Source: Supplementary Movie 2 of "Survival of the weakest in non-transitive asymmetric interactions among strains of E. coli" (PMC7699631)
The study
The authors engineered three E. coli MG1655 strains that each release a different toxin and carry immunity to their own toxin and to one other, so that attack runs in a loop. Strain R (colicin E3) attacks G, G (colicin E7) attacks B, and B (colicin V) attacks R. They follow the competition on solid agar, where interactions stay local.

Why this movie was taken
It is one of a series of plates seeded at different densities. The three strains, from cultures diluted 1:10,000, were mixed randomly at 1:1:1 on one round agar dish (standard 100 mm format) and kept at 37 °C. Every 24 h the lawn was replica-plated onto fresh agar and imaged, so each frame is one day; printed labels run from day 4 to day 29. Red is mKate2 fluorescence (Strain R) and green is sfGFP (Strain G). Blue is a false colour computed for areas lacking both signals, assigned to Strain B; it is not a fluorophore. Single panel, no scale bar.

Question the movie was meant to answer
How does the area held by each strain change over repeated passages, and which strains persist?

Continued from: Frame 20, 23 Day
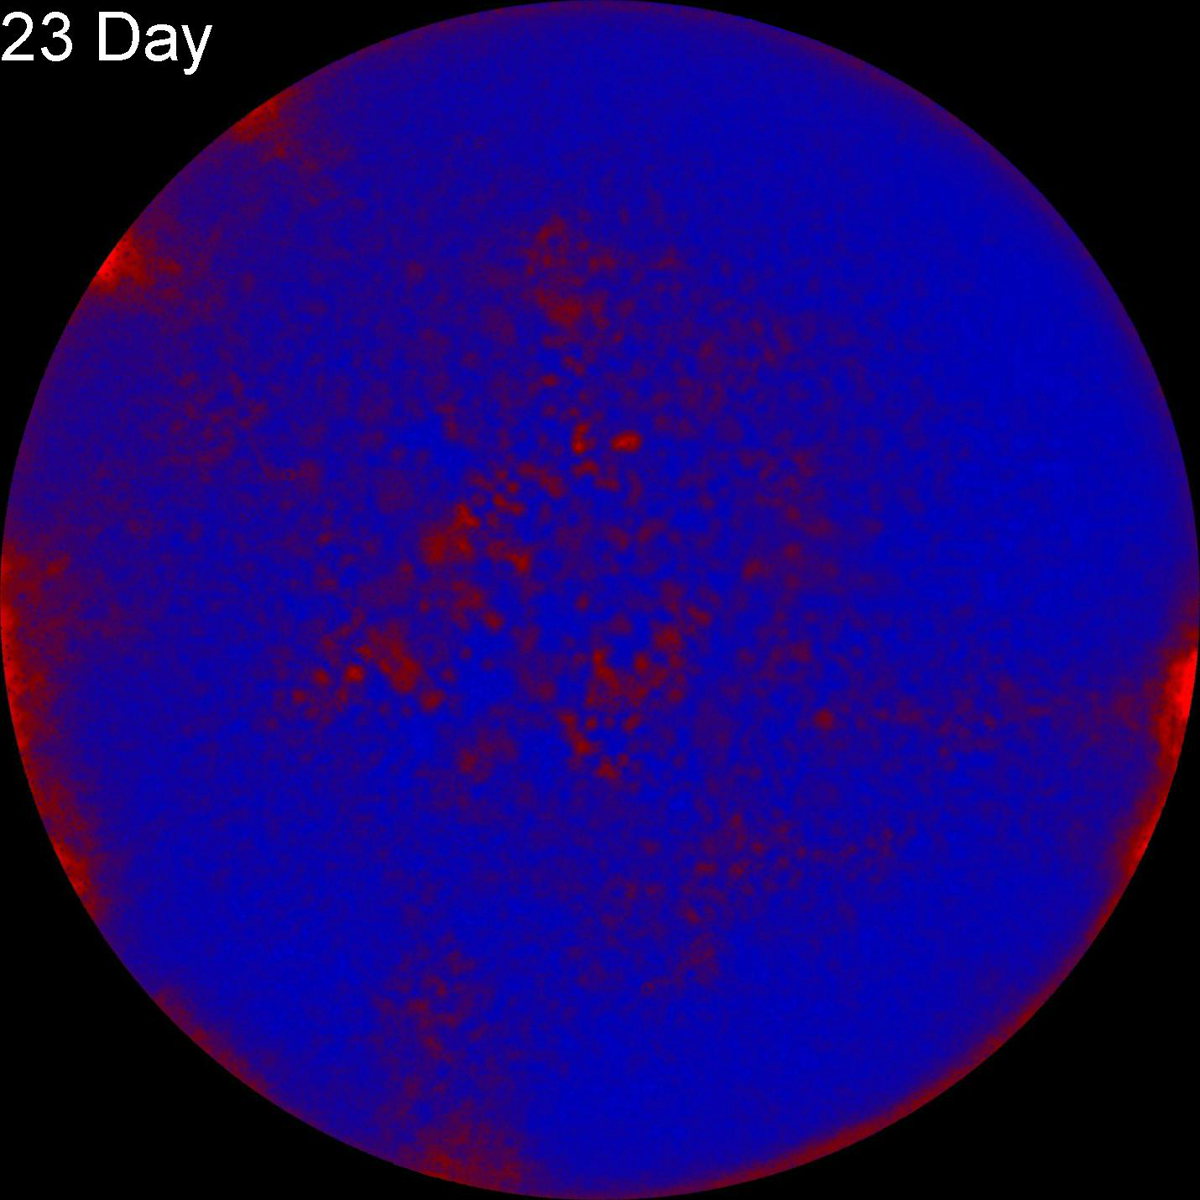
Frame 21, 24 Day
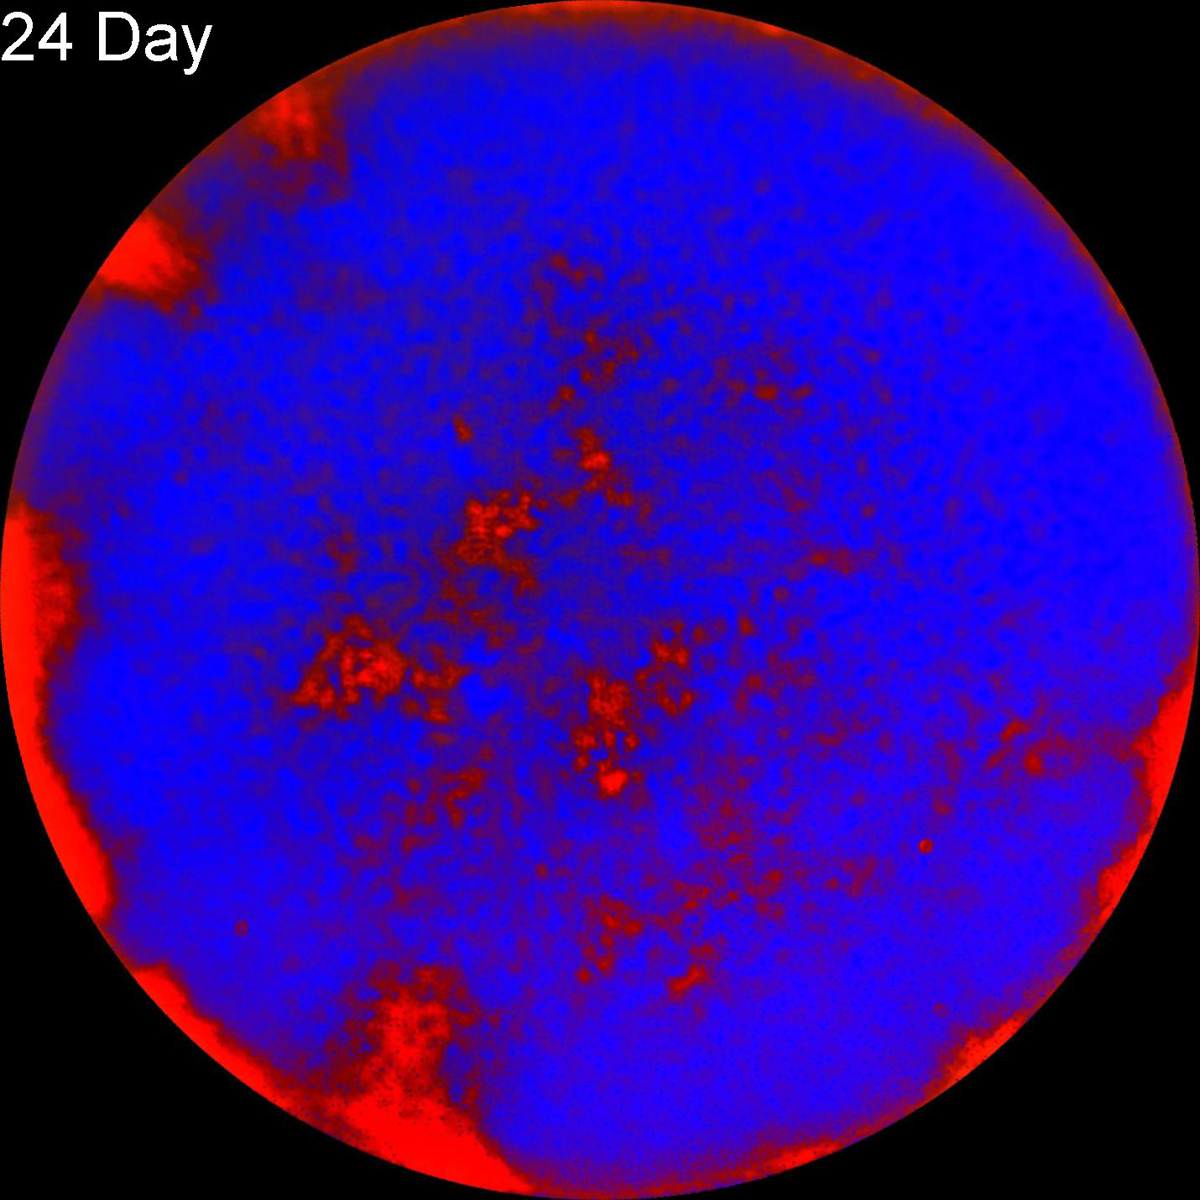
Strain R regains brightness in its rim strongholds, which supports weak transfer, thin growth or a dim display, rather than a colicin V advance, as the main reason for the day-23 dimming. Dense mKate2 returns at the left, lower-left and right margins, and the bottom block again extends inward. These blocks refill where dim, grainy R remained, which fits surviving founders regrowing. Stronger display contrast probably exaggerates the gain.

Some loss may be real: the upper-left block is still two patches separated by dim lawn, and the inward extension from the right rim has not returned. Inside, R persists as a few compact clumps near their old positions, while the upper-central cluster is sparser and faint mottling remains between the clumps. Colicin V probably hits interior R harder because B surrounds it, whereas rim blocks meet B on one side only. R and inferred B therefore still coexist, with no sfGFP from G visible.

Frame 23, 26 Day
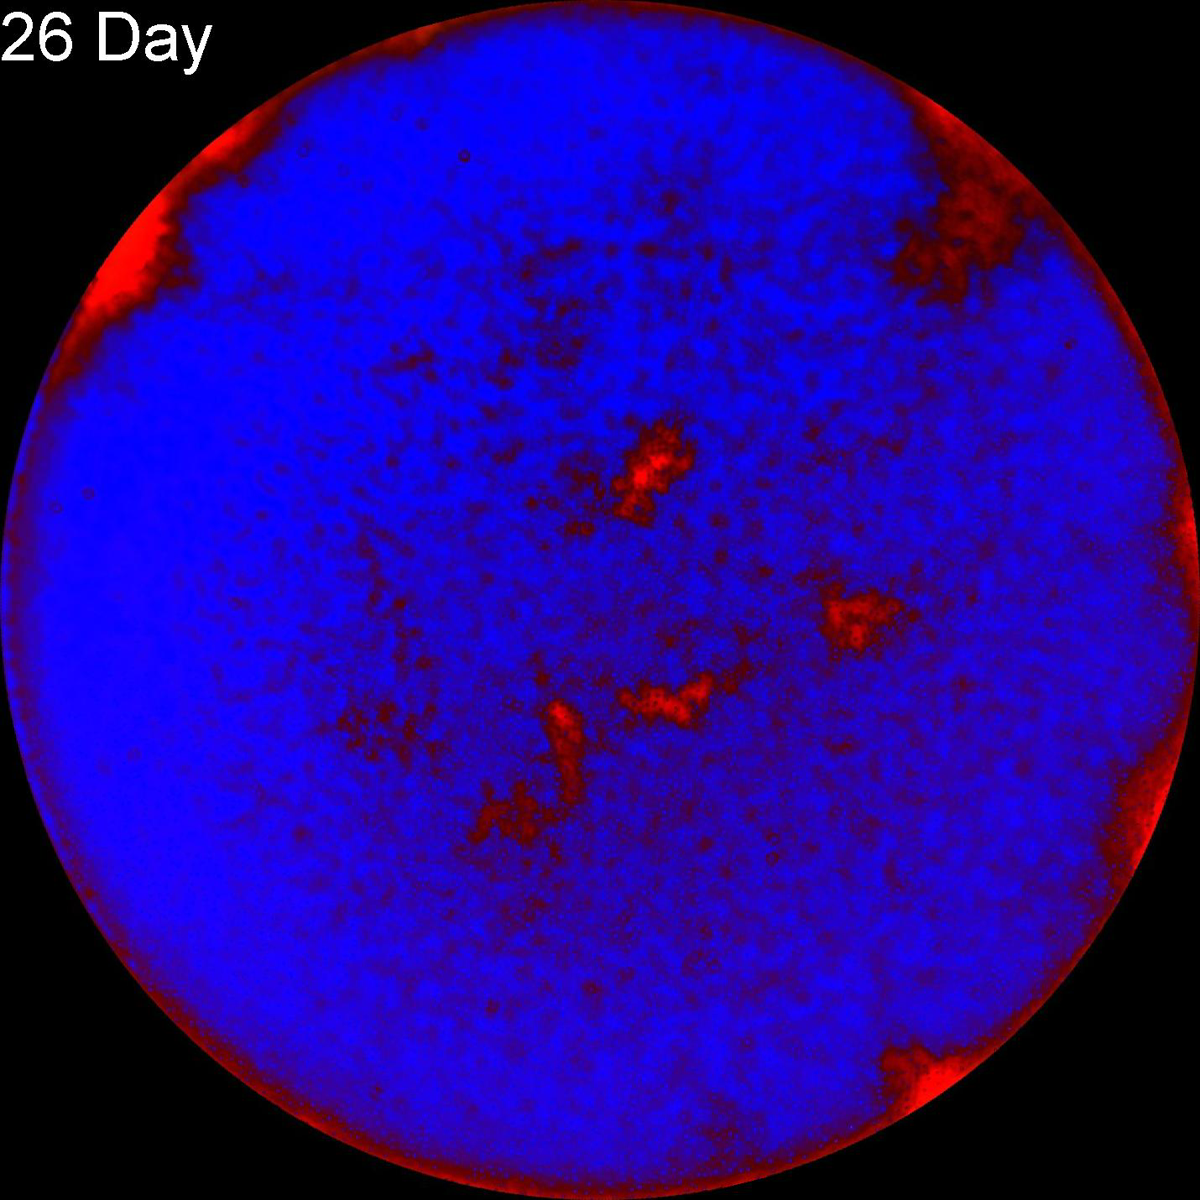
Strain R is holding the same few strongholds while losing ground around most of them, leaving lawn assigned to B nearly everywhere else. Its patch at the upper right is not a new invasion: the whole pattern reappears turned by roughly 160° counterclockwise, so the plate was reoriented, and five interior clumps keep their relative spacing. Cells printed in place and regrowing locally would preserve such a map.

Across the interior, scattered R brightened at day 25 and then faded to faint mottling, so that gain was brief or exaggerated by display scaling. The clumps that last are compact, where fewer cells probably meet B's colicin V.

The former left rim block thins to remnants and the former bottom block dims to a grainy patch, while the former right block, now upper left, stays dense. The rim rebound I described at day 24 therefore did not hold everywhere, and a rim position gives only partial protection. G's sfGFP remains undetected.

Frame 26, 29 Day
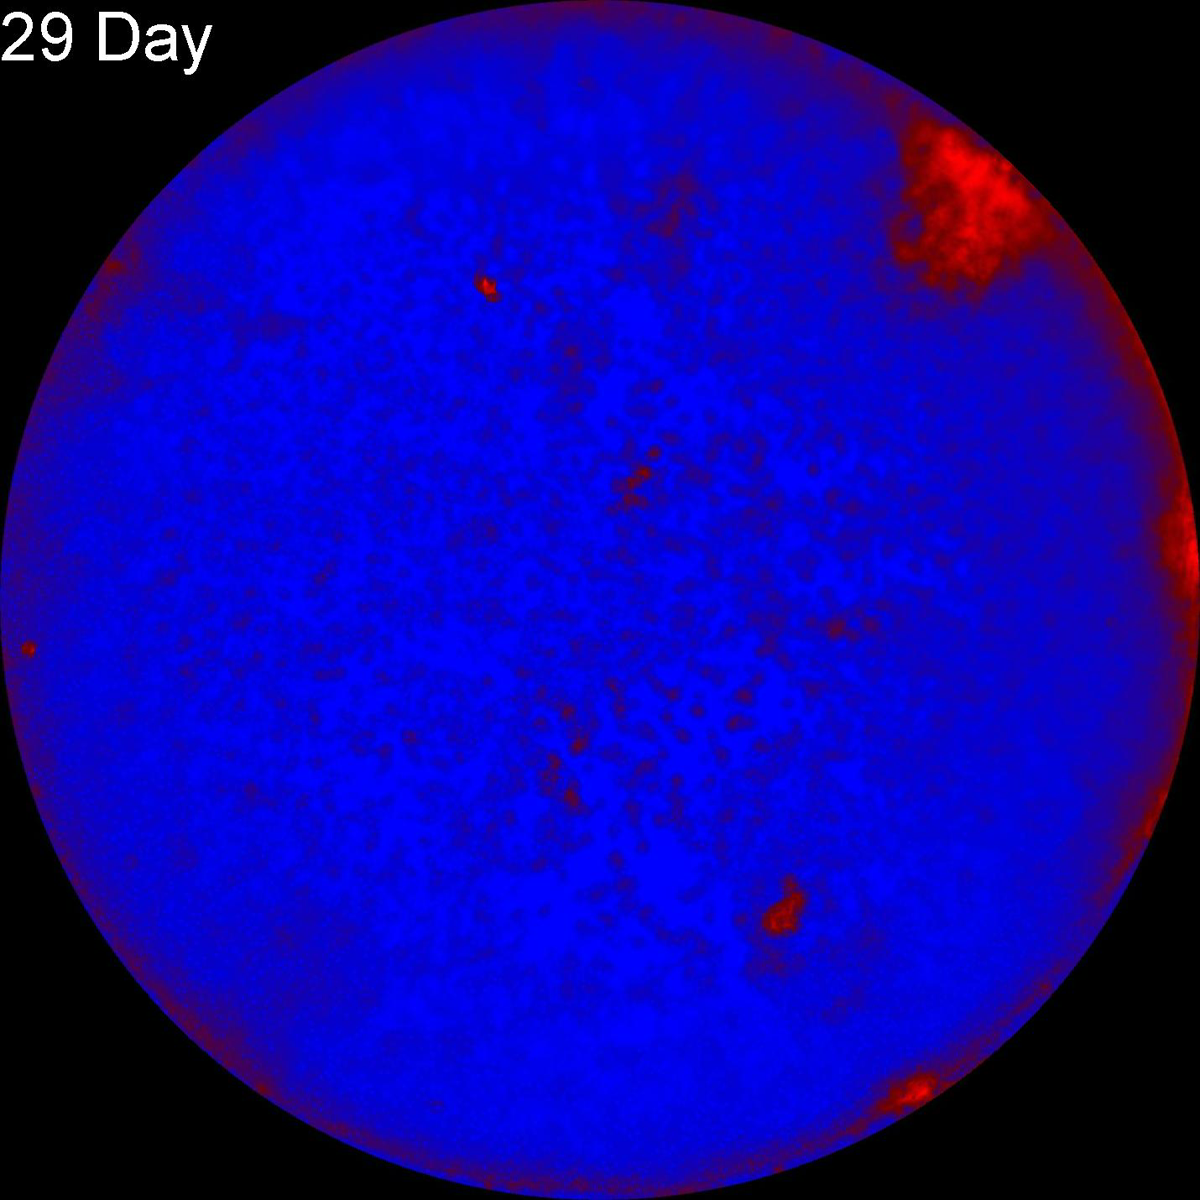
Strain B is probably winning the remaining contest: with G no longer visible to kill it, its colicin V can erode R without a check. R's interior clumps, still dense at day 27, collapse by day 28 into scattered dots at the same sites and do not recover by day 29. The upper-left rim block almost disappears and the lower-right one shrinks to a small cap, so my day-26 view that compact clumps last and that this upper-left block was holding did not survive.

Display scaling alone cannot explain this, because R's upper-right patch dims at day 28 and then becomes dense again while the old clumps stay faint. Poor transfer probably deepened the drop by leaving too few R founders: at day 28 a straight smear and a sharp-edged area with isolated round R dots cross the lower interior, much like the transfer gap of day 9. R is not eliminated: at day 29 a small clump appears low in the interior where no distinct R stood the day before, perhaps from surviving or carried-over founders. The movie ends with inferred B dominant, R a patchy minority and no distinct G domain, so three-way coexistence was not visibly sustained.

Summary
The three E. coli strains kill in a loop: R's colicin E3 stops protein synthesis in G, G's colicin E7 cuts DNA in B, and B's colicin V damages R's inner membrane. Replica plating carries the spatial map onto fresh agar, so survivors regrow largely in place. At day 4 all three hold similar areas, with large G domains near the margin and an R–B mosaic inside. By day 12, G is confined mainly to rim domains and shrinking interior islands bordered by R, probably under colicin E3. G is reduced to rim remnants by day 20 and undetected from day 22. R then persists in rim and interior strongholds, losing ground and partly rebounding, until most interior clumps collapse at day 28. By day 29 lawn assigned to B covers nearly everything. Losing G removes B's only attacker, so colicin V can probably erode R unchecked. Transfer gaps, notably at days 9 and 28, and varying display scaling blur day-to-day changes.

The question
The movie answers this partly. The direction is clear: G shrinks from about a third of the dish (day 4) to under a tenth (day 12), two specks (days 20–21) and no visible sfGFP (from day 22). R holds about half of the dish at day 12, becomes sparse by day 20, fluctuates, and remains as a few patches, about 3% of the area, at day 29. Inferred B dominates at the end. Three-way coexistence was not visibly sustained, but R still persists, so its final extinction is not shown. B's area is uncertain because absence of fluorescence also includes bare agar or dim cells, and G could survive below detection. One dish cannot show whether this order repeats, but the study's dish seeded tenfold denser also loses most G first and ends dominated by inferred B; there a compact sfGFP colony reappears at day 20 after G had nearly vanished, so an undetected strain need not be gone.

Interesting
B ends up dominant although it attacks most weakly: R lingers for a week after G disappears. The study's model, using kill curves in liquid, gives colicin V the lowest killing probability (0.1, against 0.28 for colicin E7 and 0.417 for colicin E3). In its lattice simulation G vanishes first, R shrinks to clumps and B takes over. The strongest toxin, R's, thus removes B's only enemy. I am confident in the order of loss and moderately so in this cause. Exchanging toxins among the strains, with replicate dishes, would test it.

The last G survivors, and many late R patches, sit at the rim. A margin offers enemies on fewer sides, and the simulation also leaves its largest late R block at the lattice edge, where no agar effect exists. Wetter agar, uneven transfer or edge optics could still contribute. I am fairly sure of the pattern, not its cause. Internal barriers in the agar, and viable counts from rim and centre, would separate these.

R's upper-right patch dims at day 28 and is dense again at day 29, while older clumps stay faint. It could be shielded by its size or contain colicin V-resistant mutants, for example lacking the Cir receptor; loss of cirA makes E. coli insensitive to this toxin (PMC12511343). This is a guess. Isolating its cells, challenging them with colicin V and sequencing cirA would test it.

